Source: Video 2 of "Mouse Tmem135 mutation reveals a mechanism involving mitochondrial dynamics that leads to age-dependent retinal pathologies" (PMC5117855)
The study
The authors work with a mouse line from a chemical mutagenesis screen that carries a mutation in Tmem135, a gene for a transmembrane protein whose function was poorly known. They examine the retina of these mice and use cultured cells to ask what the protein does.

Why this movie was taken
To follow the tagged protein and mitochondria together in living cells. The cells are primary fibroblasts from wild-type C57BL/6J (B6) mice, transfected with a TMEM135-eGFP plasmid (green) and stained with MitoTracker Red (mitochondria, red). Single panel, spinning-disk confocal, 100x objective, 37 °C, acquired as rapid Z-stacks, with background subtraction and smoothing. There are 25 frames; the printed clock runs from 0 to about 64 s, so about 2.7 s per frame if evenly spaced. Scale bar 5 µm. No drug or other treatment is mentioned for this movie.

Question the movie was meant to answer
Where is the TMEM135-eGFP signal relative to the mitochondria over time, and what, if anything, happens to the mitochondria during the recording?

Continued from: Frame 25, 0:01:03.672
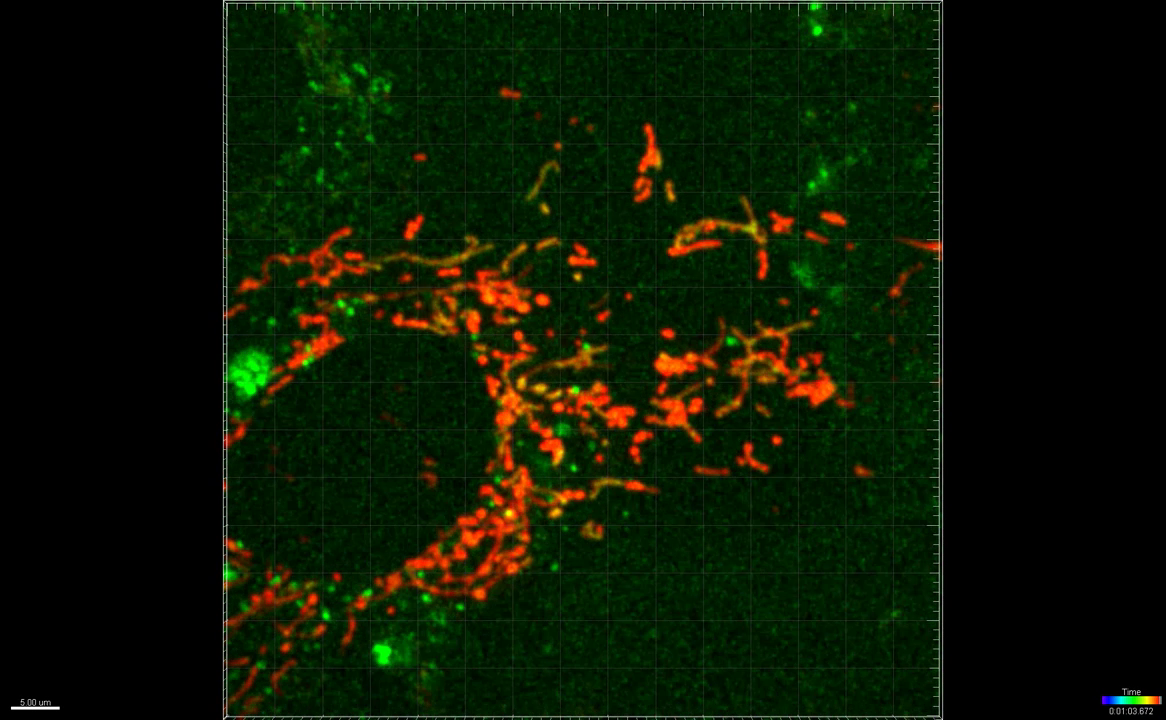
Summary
The fibroblast carries TMEM135-eGFP in discrete, mostly mobile puncta, probably vesicles or small organelles, among mitochondria that move, bend, divide and perhaps fuse. At 0 s the mitochondria form long, partly connected tubules. Puncta travel along them and pause. One on the outlying cluster moves about 2 µm by 8 s, stops, and restarts by 32 s; another runs about 6 µm at 1 µm/s before 40 s. Such stop-and-go, directed travel suggests motors on microtubules. Probable divisions occur in the outer cytoplasm (by 24 s), on the outlying cluster where a punctum had docked (by 34 s), above the nucleus (by 45 s) and beside another punctum (by 56 s), with a possible fusion by 32 s.

From about 16 s, single mitochondria lose MitoTracker signal and gain green-channel signal, mostly without visible recovery, and many more do so after 50 s. By 64 s the network's traced length is nearly a fifth less and its tubules about a fifth thicker, with more separate, rounder pieces. Depolarisation and light-induced stress probably contribute, so this need not be TMEM135's doing.

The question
Partly answered. TMEM135-eGFP is mainly in puncta that touch, travel along or pause beside mitochondria, while many others lie free; it does not coat the network (0, 16 and 32 s). Contact is therefore partial and often brief, and overlap in projected stacks cannot prove it. The mitochondria become more fragmented (compare 0, 32 and 64 s). Two divisions are placed near a punctum: an arm curls around a docked punctum at 24 to 27 s and is a free rod by 40 s, and a tubule beside another punctum breaks into pieces between 48 and 56 s; both persist to the end. Other probable divisions lack a punctum, and several paused puncta precede no cut. The movie is compatible with a role in fission but does not show one; untransfected or mutant cells would be needed for comparison.

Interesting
1. Individual mitochondria switch to weak MitoTracker and raised green signal within seconds, beside unchanged neighbours. This could be depolarisation, with flavin autofluorescence or unmasked TMEM135-eGFP. Light is a plausible trigger: irradiating CMXRos-loaded mitochondria caused rapid loss of potential in another cell line (PMC6009383), and red dyes made mitochondria bead under illumination in fission-deficient fibroblasts (PMC11853634). I am confident of the change, moderately of the cause. Test with TMRM, untransfected and eGFP-only cells, and lower light.

2. Staining can differ across a contact before it parts. In the outer cytoplasm a tubule dims by 16 to 19 s up to the border of a bright foot, and the two separate by 21 s; a similar sharp boundary lies between a rod and a weak tubule at 48 s. Matrices that separate before the outer membrane would explain this. Confidence is low to moderate, since touching mitochondria can slide apart. Test with matrix photoactivation and a Drp1 marker.

3. Many TMEM135-eGFP puncta occupy cytoplasm with few or no stained mitochondria, and a large bright body sits beside the nucleus. The puncta could be peroxisomes, where TMEM135 has been found in other cells along with mitochondria (PMC10541902), or endosomes or lysosomes, and the body an overexpression product. Confidence in identity is low. Test with organelle markers, endogenous tagging and nocodazole for microtubule dependence.

